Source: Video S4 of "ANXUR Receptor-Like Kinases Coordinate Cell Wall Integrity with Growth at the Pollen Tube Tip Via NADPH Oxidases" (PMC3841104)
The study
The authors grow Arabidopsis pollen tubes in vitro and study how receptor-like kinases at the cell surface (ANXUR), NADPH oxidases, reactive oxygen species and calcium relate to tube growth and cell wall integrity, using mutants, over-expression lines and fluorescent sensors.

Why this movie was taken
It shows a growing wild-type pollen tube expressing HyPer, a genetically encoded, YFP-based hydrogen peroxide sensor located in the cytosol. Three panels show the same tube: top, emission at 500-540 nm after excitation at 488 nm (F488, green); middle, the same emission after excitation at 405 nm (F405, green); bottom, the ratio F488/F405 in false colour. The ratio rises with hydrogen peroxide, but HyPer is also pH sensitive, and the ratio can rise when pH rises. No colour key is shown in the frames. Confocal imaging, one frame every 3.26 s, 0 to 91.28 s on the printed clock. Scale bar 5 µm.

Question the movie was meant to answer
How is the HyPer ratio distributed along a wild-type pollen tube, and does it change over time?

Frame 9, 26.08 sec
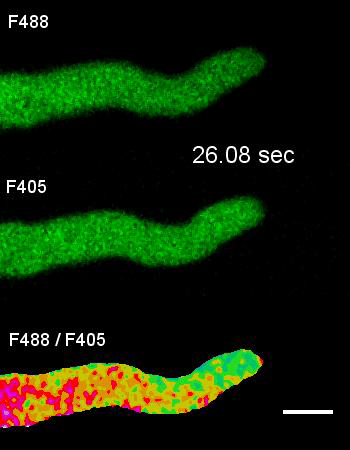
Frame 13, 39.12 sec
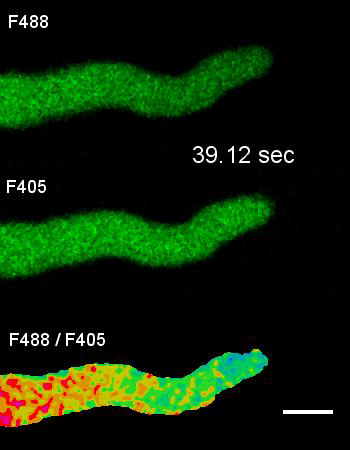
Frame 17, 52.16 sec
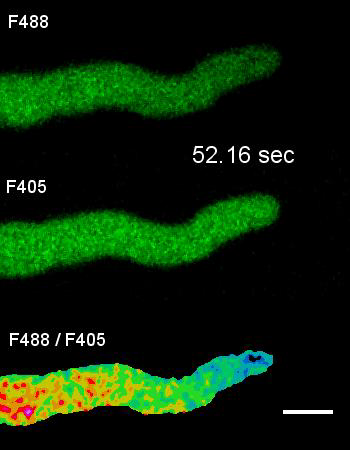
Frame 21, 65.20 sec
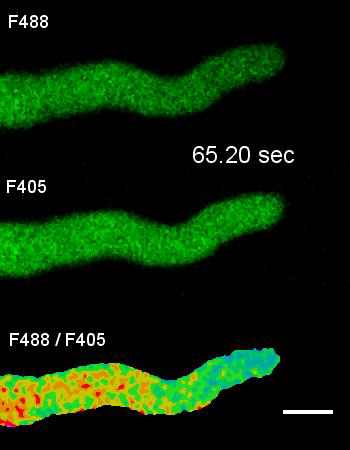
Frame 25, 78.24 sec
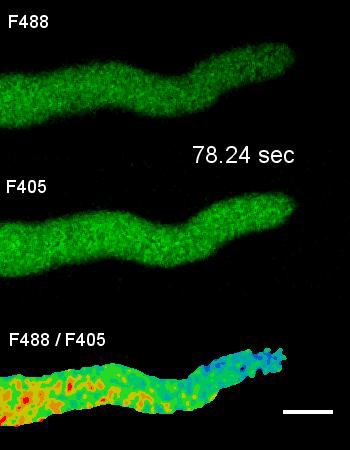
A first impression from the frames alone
Apical HyPer ratio falls during or just after faster growth and recovers when growth slows. Seen: the apical ratio is low at about 33, 52 and 75-78 s, during or shortly after quicker extension, and it recovers during the slowdowns near 55-65 and 81-91 s. In the last burst (65-75 s) the ratio is still rising as extension picks up, then drops. Known: proton influx at Arabidopsis tube tips has been reported to lag growth by a few seconds [PMC5853864]. Inference: growth may pull protons into the apex after a delay, so the peroxide sensor may partly be reading a growth-linked pH signal. There are few events, the steps are near measurement error, and only one tube was filmed.

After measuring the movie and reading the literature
Peroxide-sensor dips only loosely follow growth spurts
In one growing pollen tube (1 of 1 filmed) the peroxide-sensor signal at the tip dips several times and rises when growth slows at the end, but the dips run along the whole visible tube, only 4 of 7 follow faster growth by every tracking method, and the authors had already plotted both curves and seen no correlation.

The limits come first. This is one tube over 91 s, with no other HyPer movie to repeat it, no pH-control sensor, and a tip that can be tracked only in the sensor's own fluorescence. The key test of an apex-specific effect came out against it: after the fluctuation shared with the shank is removed, the tip signal has no clear link to growth.

The ratio swings themselves are real. Recomputed from the raw panels, the tip ratio dips at 33, 52 and 75-78 s and rises from 0.50 to 0.75 at the end, matching the authors' curve as I read it by eye (r 0.98). The dips come from F488 while F405 at the tip stays within 2%, which argues against focus loss. But 6 and 11 µm behind the tip and the shank move with it (r 0.82-0.92), with the largest swing at the tip.

Growth is measured less well. Tip error is about 0.85 px against a departure from steady growth of 1.2-1.4 px; the F488 tracker misses the middle bursts, and only the final slowdown is clear in all four trackers. My total advance, 4.4 µm, is below the published 5.4 µm. Of seven dips, four follow above-median growth in every tracker, one in three of four, and the first two mostly do not.

With smoothed tracks, the ratio is lowest about 5 s after faster growth (r about -0.7, p 0.006-0.012); a test across all trackers and settings gives p 0.022. Unsmoothed, p is 0.07-0.17, and the authors' plotted values give 0.10-0.17. Dropping the last frames lowers r to -0.40 to -0.45. Unlinked simulated series reach |r| of 0.67 in 22.5% of runs, and a true link would be found about half the time. So coupling is suggested, not shown and not excluded.

The cause is untested. A ~4 s lag of proton influx behind growth is published for Arabidopsis tubes, which makes the proton idea plausible, but HyPer answers to pH and peroxide alike, the lag is only one to two frames, and the shank shows it too. Excitation gain also remains a possible contributor.

The nearest known work is the source itself: Figure S8B plots this tube's tip ratio against its growth rate, and the text says they did not seem to correlate and argues against pH. Figures 6, S7, S8 and S10 and Text S1 were checked. What is left is a weak lagged relation and an uncommented tip-shank co-fluctuation in a single tube: low interest without many tubes and a pH control.

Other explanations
1. Delayed growth-linked proton entry lowers the ratio (reader's view), about 15%. Needs a pH sensor and more tubes; neither is available. For: sign and lag; extracellular H+ influx lags growth by ~4 s in Arabidopsis tubes; acidic tip follows growth in lily. Against: lag is 1-2 frames; no apex-specific part linked to growth; authors argue tip pH varies where HyPer is little pH-sensitive.
2. Growth-linked change in H2O2 itself, about 15%. For: ratio 16-18 times lower in rbohH rbohJ; frame-to-frame F488 and F405 at the tip oppose each other (-0.46), as a sensor shift would give. Against: pH would do the same; detrended F488-F405 correlation at the tip is +0.27, which does not support it; the mutant tests the level, not timing.
3. 488 nm laser or gain fluctuation, about 10% as main cause. For: F488-only, shared along the tube. Against: fractional swing is larger at the tip, log slope 2.2 and frame-to-frame 1.8 or more, r 0.56, where pure gain gives 1; an uneven offset could inflate this (inference).
4. Focus or ROI drift: disfavoured; F405 steady to 2%, and the axial ratio gradient of about 0.1 per 4 µm makes a 1 px error trivial (inference).
5. Mask loss: tip in the colour panel is ragged at 52 and 75-78 s, but the dip is present in the raw panels too, so the mask does not create it.

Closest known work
Nearest: PMC3841104, the source (opened): same tube and same two quantities, concludes no apparent correlation. Left as new: only a suggestive ~5 s lagged negative relation and the tip-shank co-fluctuation, in 1 tube.
PMC5853864 (opened at passages): Arabidopsis tubes in a synchronised regime; extracellular H+ influx and cytosolic Ca2+ lag growth by ~4 s. Similar lag; measures flux and calcium, not HyPer.
PMC5371762 (opened at passages): lily; states the acidic tip follows growth and the alkaline band leads. Different species and signal.
PMC11591785 (opened at passages): HyPer1 in Arabidopsis tubes given RALF4; title reports growth halt with raised ROS; pH caveat stated. Same sensor type, but a treatment, not spontaneous dips.
PMC9363702 (opened at passages): root-hair review; extracellular pH maxima lag growth by ~7 s. Different cell.
No paper on spontaneous HyPer lag against growth in pollen tubes appeared in checks (open PMC titles and abstracts only). Lassig et al. 2014, on oxidases dampening growth oscillations, was seen only as a citation, was not returned in a check and was not read; it may hold relevant data.

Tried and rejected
Four tip trackers, smoothed and raw, linear and quadratic detrending, tip ratio, tip/shank and F488: sign mostly agrees, significance does not. Dividing by shank left -0.61 to -0.63 smoothed (F405-including trackers), which I first read as support for a tip-specific part; dividing leaves most of the tip's larger swing, and regressing the shank out leaves only -0.11 to -0.34 at the ~5 s lag across trackers, with the strongest residual correlation in the F405 tracker raw being positive (+0.39). Ratio change versus growth: no consistent negative relation, -0.29 to +0.44. Sinusoidal positive control: power 15%, replaced by an aperiodic one at 49%. Video S6 opened but not measured: no HyPer. My growth total (4.4 µm) differs from the published 5.4 µm; not resolved.

